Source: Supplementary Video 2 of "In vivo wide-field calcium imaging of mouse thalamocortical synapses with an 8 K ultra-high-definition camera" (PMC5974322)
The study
The authors couple a spinning-disk one-photon confocal microscope to an 8K camera and test it for imaging axonal boutons (presynaptic swellings, about 0.5 µm) over about 1 mm² of cortex in living mice.

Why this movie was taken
It is the example recording of thalamocortical axons in layer 1 of motor cortex, through a cranial window, in an awake, head-fixed C57BL/6 mouse performing a forelimb movement (lever-pull) task. Virus injected into the motor thalamus makes thalamic neurons and their axons express the calcium sensor GCaMP6s (brighter when calcium rises), shown in greyscale. The left panel is the whole field, 1106 × 900 µm, down-sampled and Gaussian filtered; right panels 1–3 magnify the numbered white boxes, 185 × 185 µm each. Images acquired at 60 fps were averaged over 40 frames, so each averaged image covers about 0.67 s; playback is 10× true speed. No clock or scale bar is visible in the supplied frames. The paper mentions blood vessels in the imaged cortex.

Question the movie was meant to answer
Can fluorescence changes in small axonal structures be seen across this field, and where and when do they occur?

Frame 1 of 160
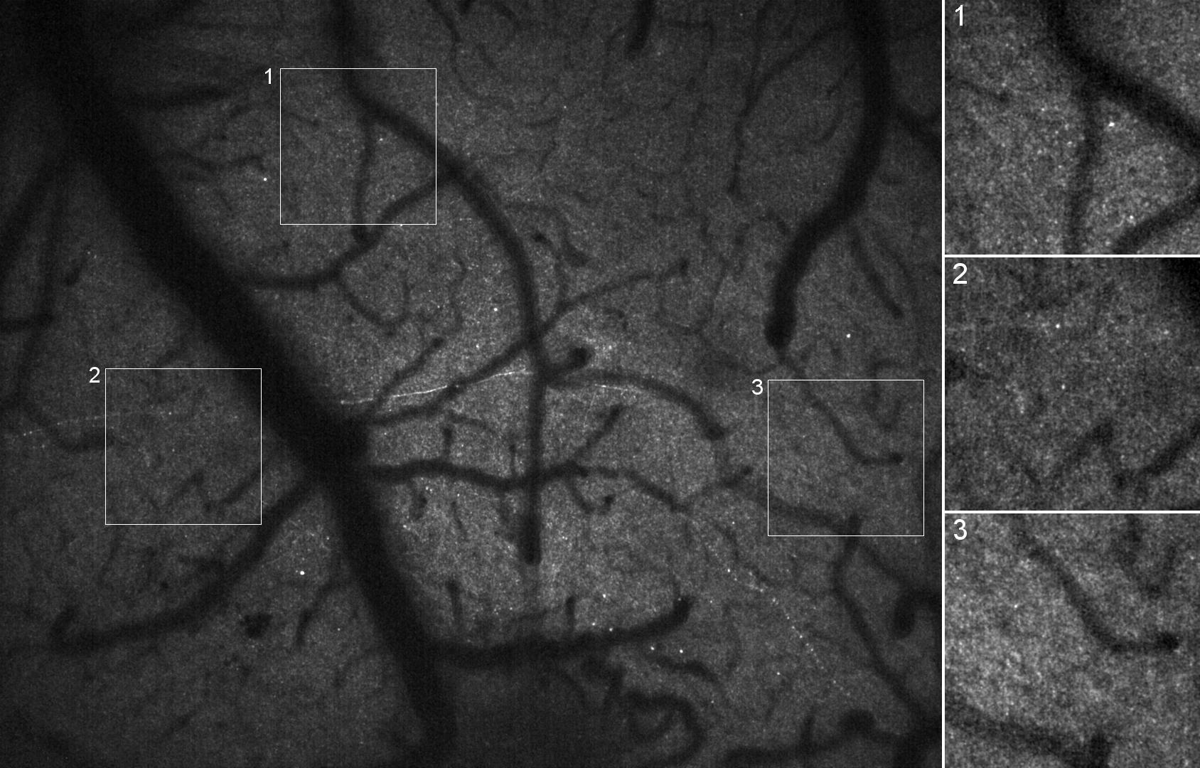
Neurons in the motor thalamus send axons up to layer 1 of motor cortex, where their boutons contact mainly the apical tuft dendrites of pyramidal cells, carrying subcortical motor signals to the cortex. When a spike invades a bouton, voltage-gated calcium channels open, and the calcium that enters triggers glutamate release and also binds GCaMP6s. Brightening therefore reports presynaptic activity, though the sensor's slow decay and the 0.67 s averaging merge closely spaced spikes. The recording asks whether such events can be resolved, bouton by bouton, while the mouse is awake and performing the lever task.

At this moment most of the axon population looks dim: a fine, grainy haze fills the neuropil, probably many unresolved axons plus out-of-focus fluorescence. A few axons stand out. One runs as a thin continuous line away from the large vessel's branch point, and another, below region 3, appears as a row of beads, as expected for boutons strung along one axon. Isolated puncta are scattered elsewhere, including a few in regions 1 and 2, while region 3 is nearly featureless. A single frame cannot tell whether these bright structures are firing or simply hold more sensor. Surface vessels and their branches appear dark because blood carries no GCaMP and haemoglobin absorbs light, so they hide axons beneath them.

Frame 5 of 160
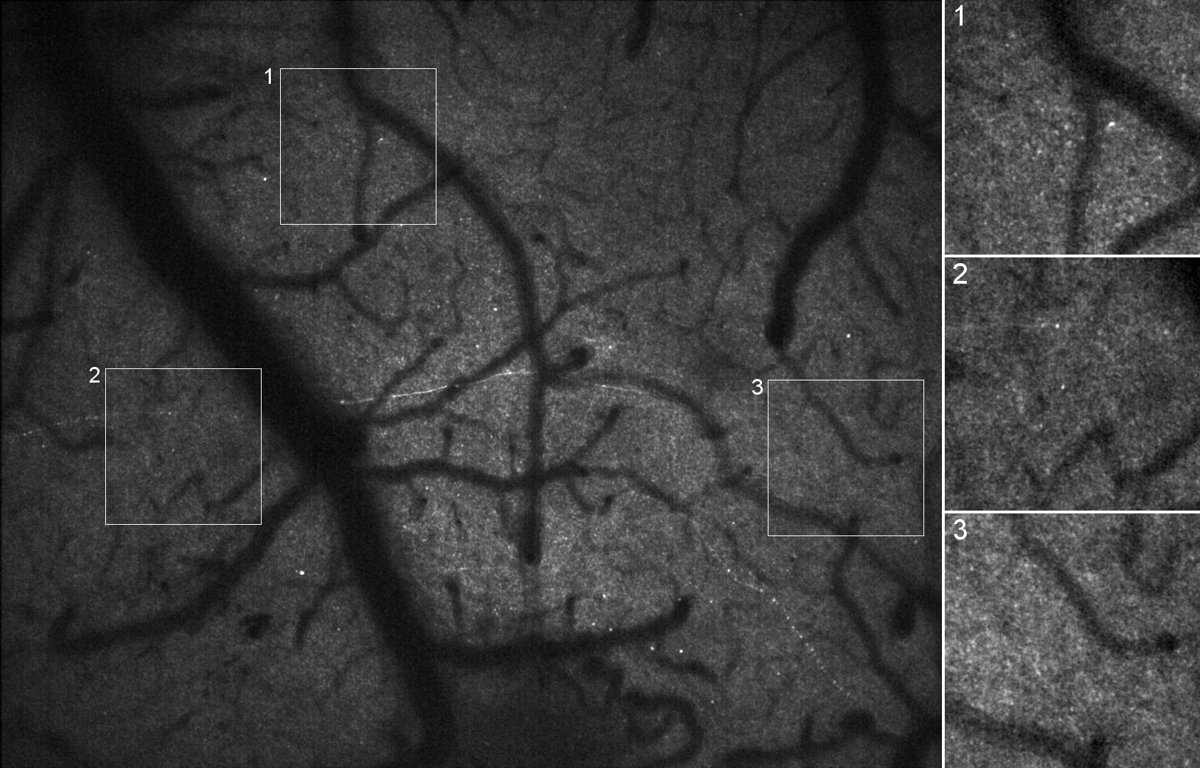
The thalamic axons show no clear new calcium event over this interval, roughly 2.7 s if each frame is one average. The continuous axon near the large vessel's branch point and the beaded one below region 3 hold nearly the same brightness throughout, as do the brightest isolated puncta. Weaker puncta in regions 1 and 2 waver from frame to frame, but no more than the surrounding grain does, and region 3 stays featureless.

This steadiness favours a standing signal in the bright structures, probably from high GCaMP6s content or raised resting calcium, and some lone puncta could be autofluorescent. Sustained firing is not excluded: GCaMP6s decays over about a second or more, so closely repeated spikes could blend into a plateau. The other axons may be quiet or firing too sparsely to rise above the haze. The interval therefore serves as a baseline for judging later transients.

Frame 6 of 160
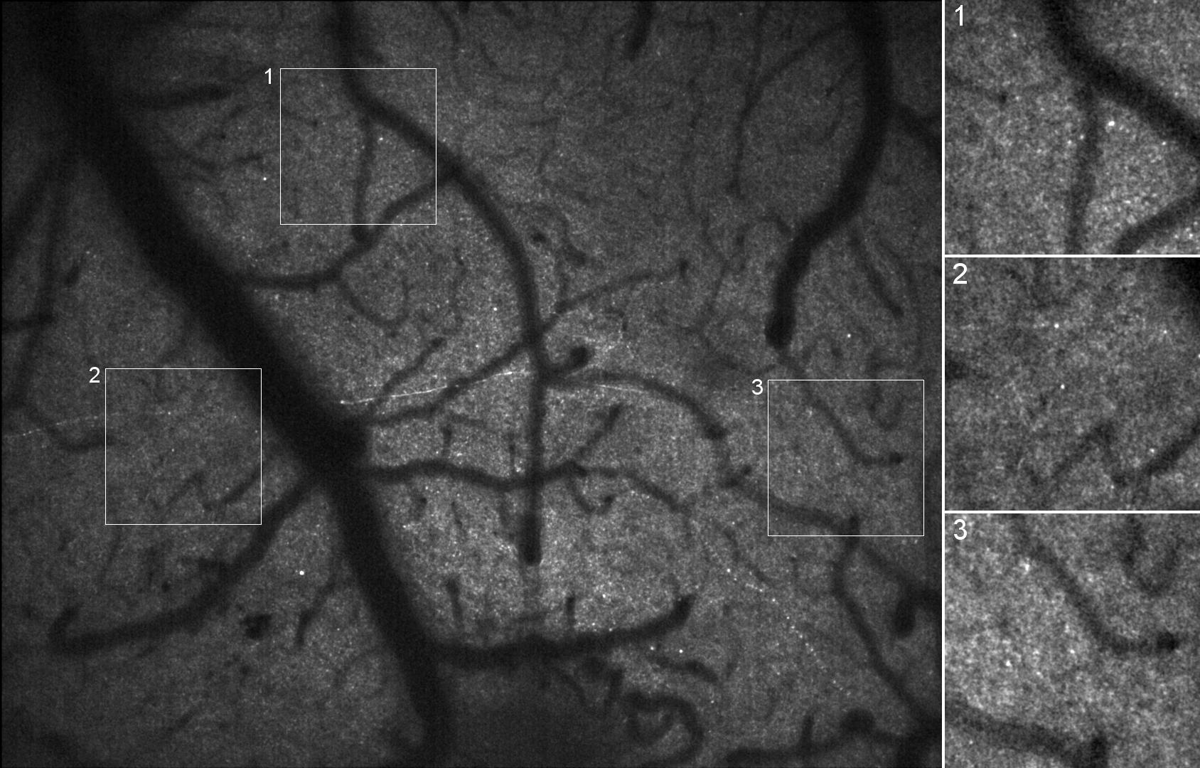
Layer 1 neuropil brightens across the whole field within one averaged frame, about 0.67 s, by roughly 14%, and small puncta stand out in each magnified region: beside the vessel branches in region 1, toward the right side of region 2, and in the previously featureless region 3. A volley through many thalamic axons, perhaps linked to movement, could do this, because calcium entering many boutons at once would raise both the resolved puncta and the unresolved haze.

Fine detail softens across the field in the same frame, so the brain probably moved while this average was being collected. The continuous axon by the large vessel's branch point and the beaded axon below region 3 look less distinct, but mainly because the neuropil around them is brighter; their own signal above that background holds or rises slightly. Vessels likewise gain contrast because the tissue beside them brightens more than their dark interiors. This favours calcium entry over a simple loss of focus, although a depth shift of a few micrometres can change the brightness of boutons this small (PMC7318612).

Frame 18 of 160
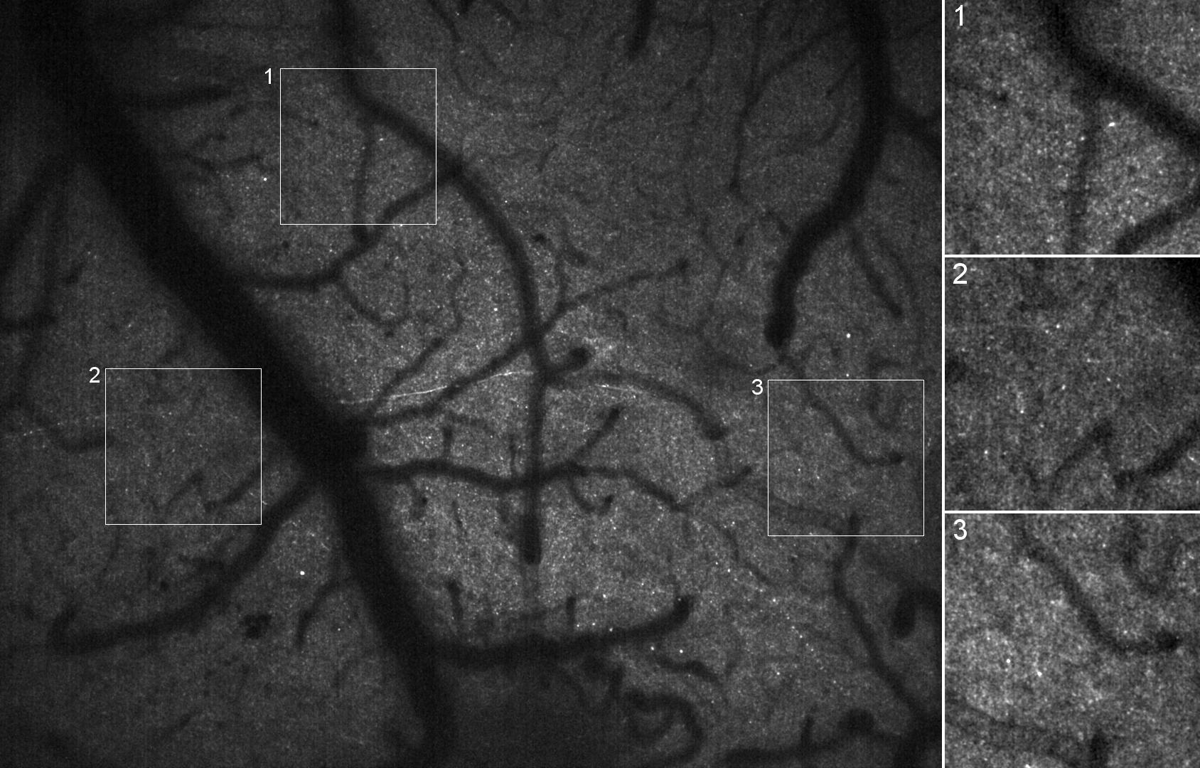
Thalamic axons fire in two closely spaced shared volleys over these roughly 8 s. Layer 1 haze peaks near frame 8 and falls until frame 12, then jumps again at frame 13 to an equal peak at 14 before decaying over about 3 s, as calcium clearance and slow GCaMP6s decay would predict.

The second volley brings the first clear candidate for a single-axon event. A short row of beads lights up at frame 13 beside the central vessel, running down from a punctum that was already bright, and is fading by 16-17. Beads brightening together along one path fit a spike or burst invading successive boutons. A bright streak beside the looped branch across that vessel lights with it. Between the volleys, a small cluster in the upper left of region 1 brightens around frame 10 and is gone by 12, as if a few boutons fired separately.

Fine detail softens again at frames 13-14, so the brain probably moved with the second volley too. The vessel along region 3's lower edge turns paler at frame 18 while other vessels keep their contrast, which points to a change in its blood content rather than in focus.

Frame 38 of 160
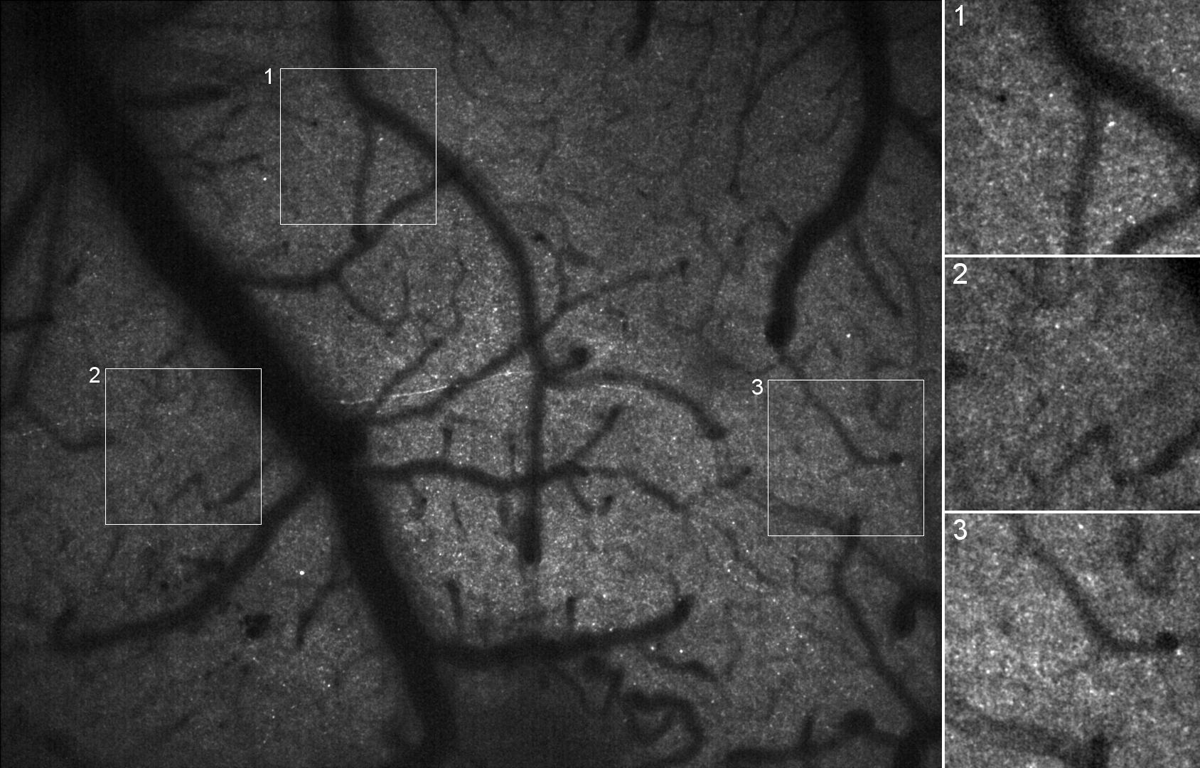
The thalamic axon field stays comparatively quiet for about 12 s. At frame 37 the layer 1 neuropil begins to brighten again across the field and climbs further at 38, while puncta become more conspicuous in region 3. Fine detail softens as it does so, suggesting a recurring behaviour, perhaps a lever pull or body movement, that jostles the brain and accompanies a thalamic volley. The continuous axon and the beaded axon below region 3 remain traceable as the brighter neuropil closes in on them, so neither is carried out of focus.

During the lull, local groups act alone. A tight cluster left of region 2's fine vessels brightens at frames 22-24 while those vessels hold, and the upper-left cluster of region 1 reappears around frame 25. Neighbouring boutons probably fire in brief bursts without a field-wide volley.

The vessel along region 3's lower edge is pale until frame 28, darkens in one step at 29 and stays dark while the haze is low and other vessels are unchanged. Its blood content probably changed locally. A punctum in upper region 2 and one beside region 1's vessel branch persist throughout, more like standing signals than transients.

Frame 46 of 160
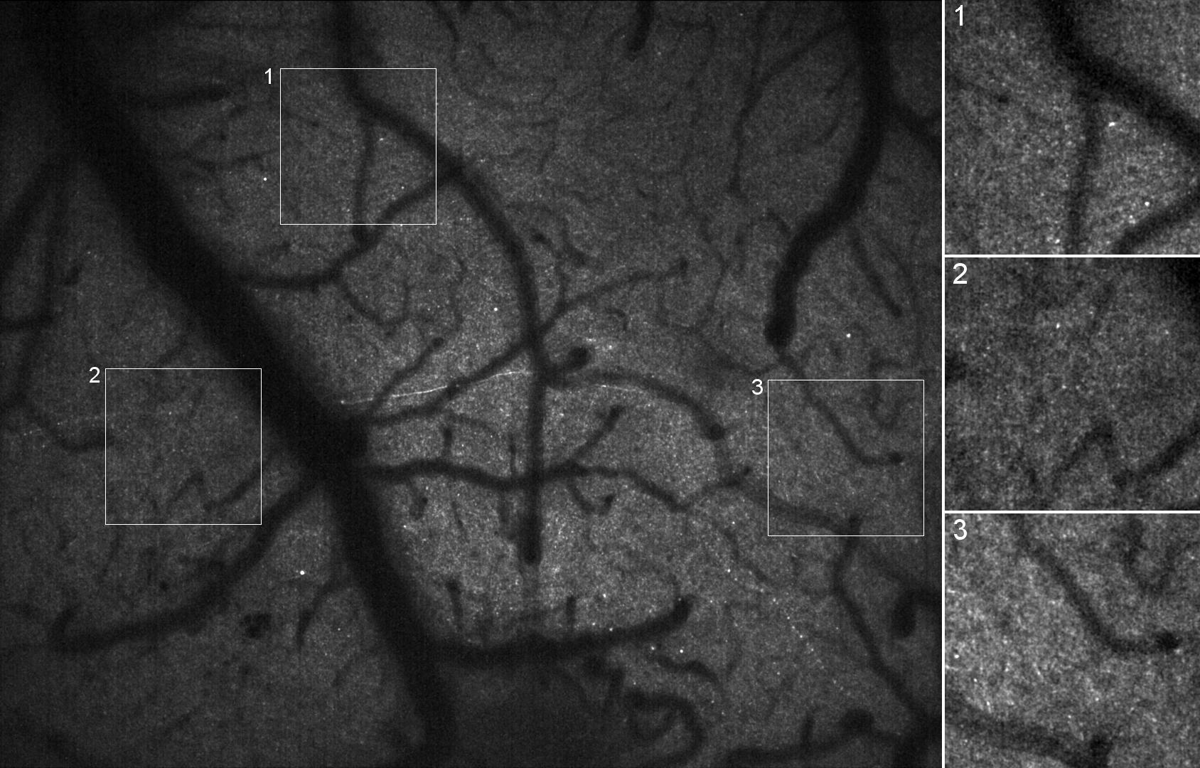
Thalamic axons probably finish a bout of shared activity here. The layer 1 neuropil stays bright through about frame 42, then dims over the next 2–3 s, most plainly in regions 2 and 3, a pace compatible with calcium clearance and slow GCaMP6s decay after firing stops. The continuous axon and the beaded axon below region 3 hold their signal throughout and simply stand out better as the haze falls, so the dimming is not a return from another depth.

Single boutons offer better candidates. A punctum just beyond region 3's outer edge turns on by frame 41, peaks at 42 and is fading by 44-45, a rise and fall of about 3 s. One above the fine vessels in region 2 and a short row along its lower edge brighten at 41-42, while neighbouring vessels and region 2's persistent punctum remain. Brief presynaptic calcium rises are the likeliest cause, though a small depth shift cannot be excluded.

As the haze falls, a cluster beside region 1's lower vessel becomes clearest at about frames 43-45, later than the field-wide rise. Some boutons may therefore fire late in a bout.

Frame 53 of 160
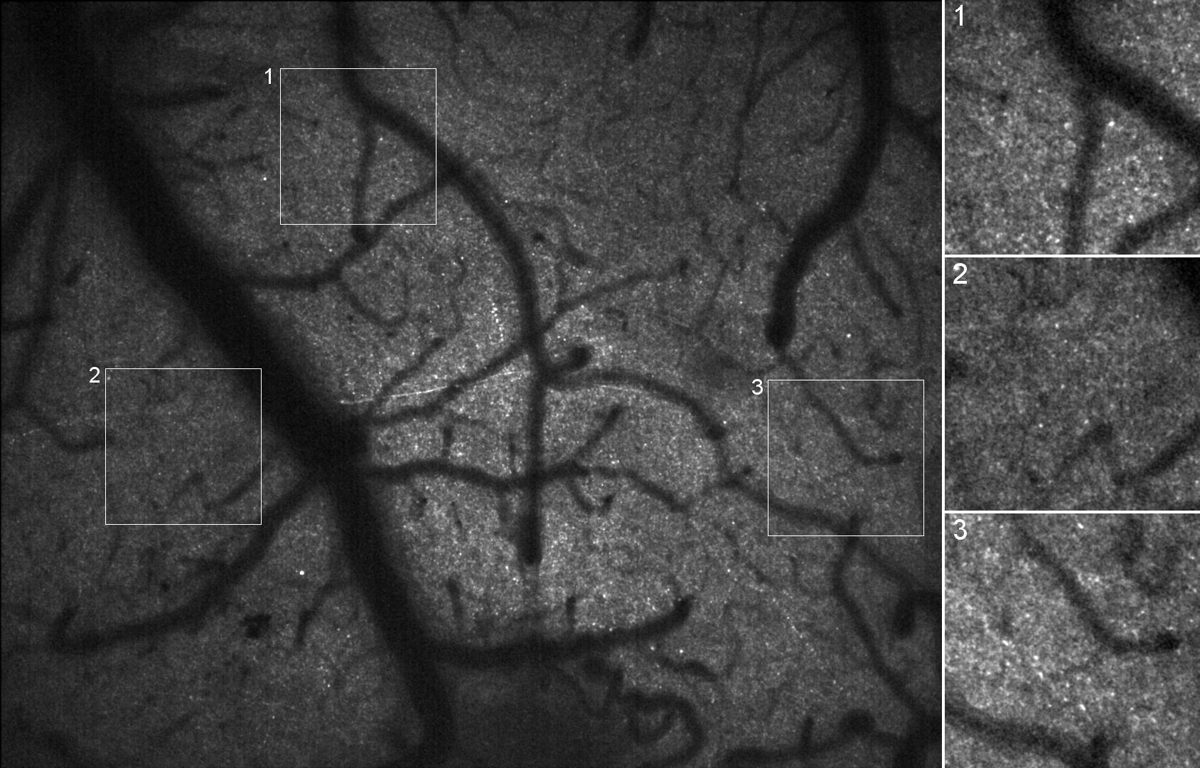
A thalamic axon fires again with the next shared volley. After about 3 s of little change, the row of beads beside the central vessel relights at frame 52 and is brighter at 53, along the path it followed in the volley of frames 13-16. Return of the same beads after about 26 s supports one axon whose boutons are recruited repeatedly.

The layer 1 haze jumps at frame 52 and climbs further at 53, about 20% above its resting level, with many puncta emerging in regions 1 and 3. Fine detail is softest at frame 52, so movement of the brain and the thalamic volley begin within the same averaged frame and their order cannot be read. By 53 detail is recovering while the bead row and haze are still rising, which refocusing explains poorly. The beaded axon below region 3 remains traceable throughout.

Earlier, the cluster left of region 2's fine vessels brightens at frame 49 and is gone by 51 while nearby vessels hold. It is the group that brightened around frame 23, again during a lull, so a brief local bouton event is likely.

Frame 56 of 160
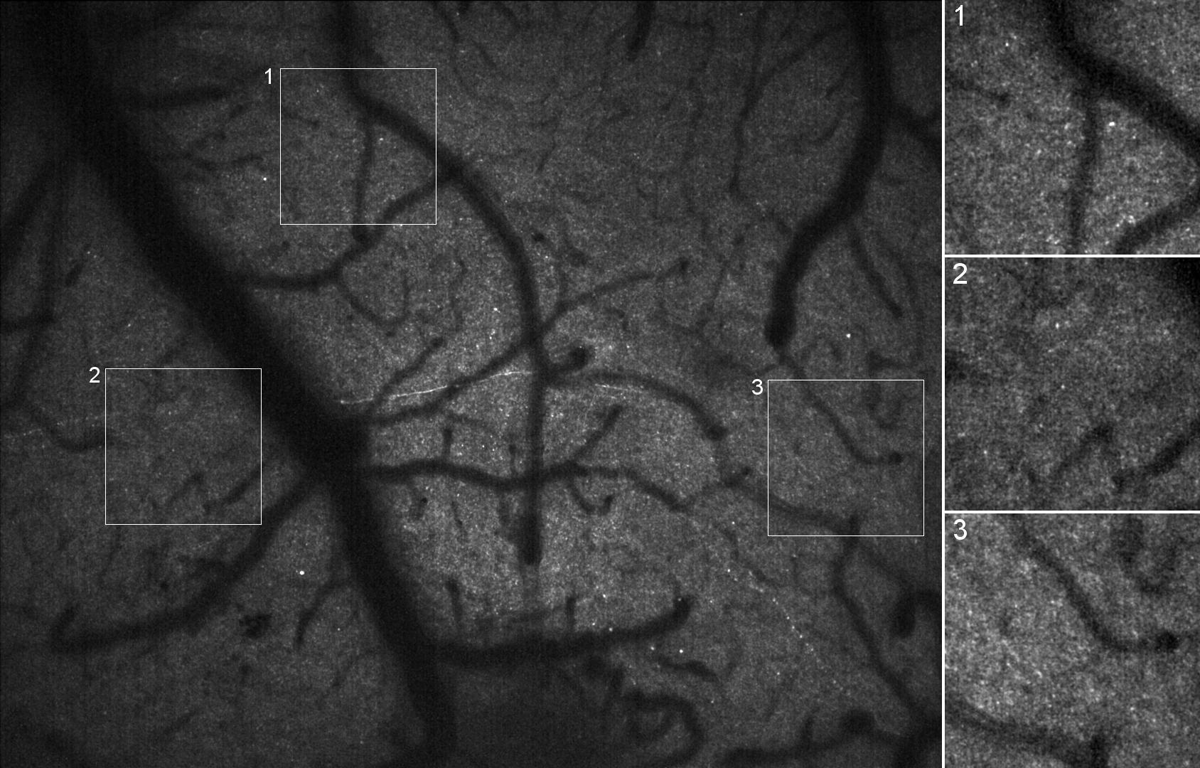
Thalamic axons are probably coming down from the shared bout of activity. Layer 1 haze stays high through frame 54, then falls over frames 55 and 56, and most of region 3's fresh puncta fade with it, although the vessel crossing that region remains clear. A fall over 1–2 s fits calcium being cleared from boutons while GCaMP6s slowly releases it.

The bead row beside the central vessel weakens over the same period and is nearly gone by frame 56, leaving mainly the punctum that was bright before it. A rise and fall lasting a few seconds strengthens the case for a burst passing through one axon's boutons.

The decay is cleaner than the onset. Fine detail is already back to its resting sharpness at frame 54, while haze and beads are still raised, so their later fall is not explained by the tissue settling. The beaded axon below region 3 and the part of the continuous axon beyond the vessel keep their signal and stand out more as the surrounding neuropil dims.

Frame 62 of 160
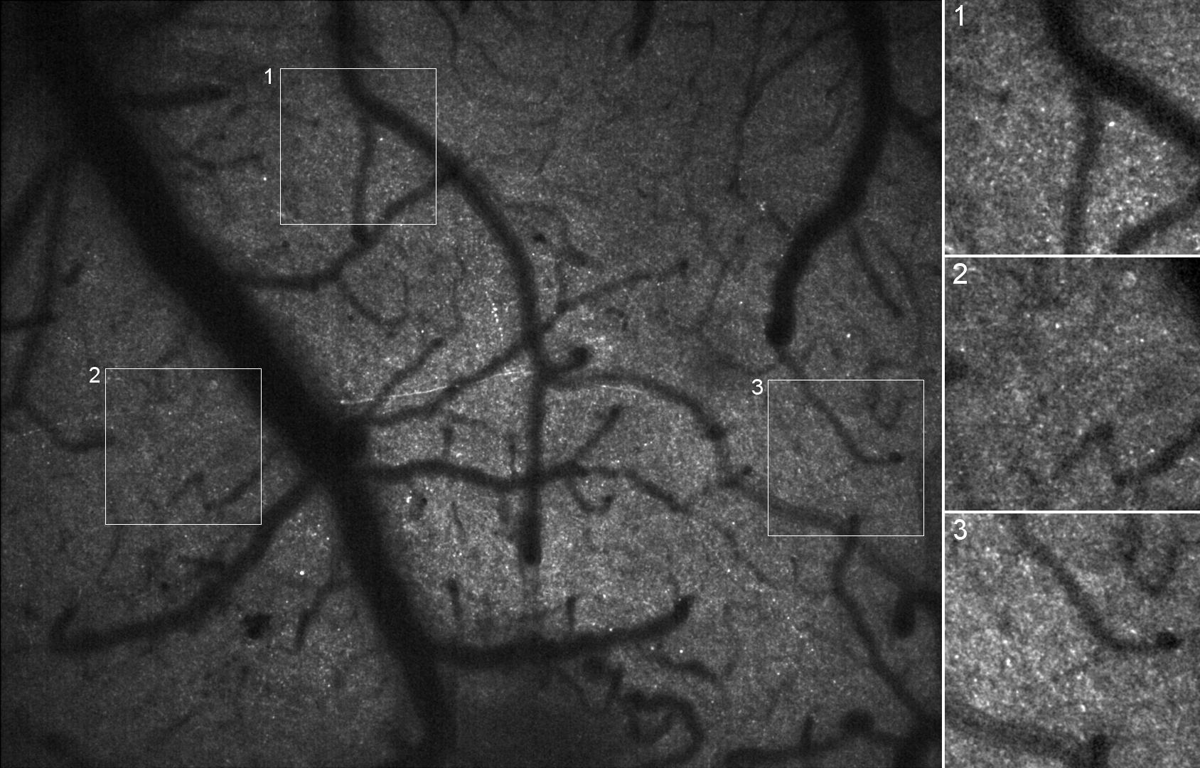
A thalamic axon probably fires again here, together with many of its neighbours. The layer 1 neuropil stays dim for about 3 s through frame 60, then brightens at frame 61 and further at 62. The bead row beside the central vessel relights at frame 61, about 6 s after its previous lighting, along the same short path. This is its third appearance, and a wider set of puncta, including the bright streak beside the looped branch, returns with it. The same group of axons is probably recruited by repeats of one event, perhaps one kind of movement.

Fine detail softens sharply at frame 61, as expected if the mouse moves when the volley starts. The beaded axon below region 3 and the continuous axon keep their own signal at 61 and 62, although brighter neuropil makes them less conspicuous, and region 3's vessels stay clear while puncta emerge around them. Calcium entry therefore probably contributes most. New puncta also appear beside a small vessel below the large branch point, where others lit in the volleys of frames 8-15. A stereotyped movement could still bring the same structures into focus each time, so refocusing is not fully excluded.

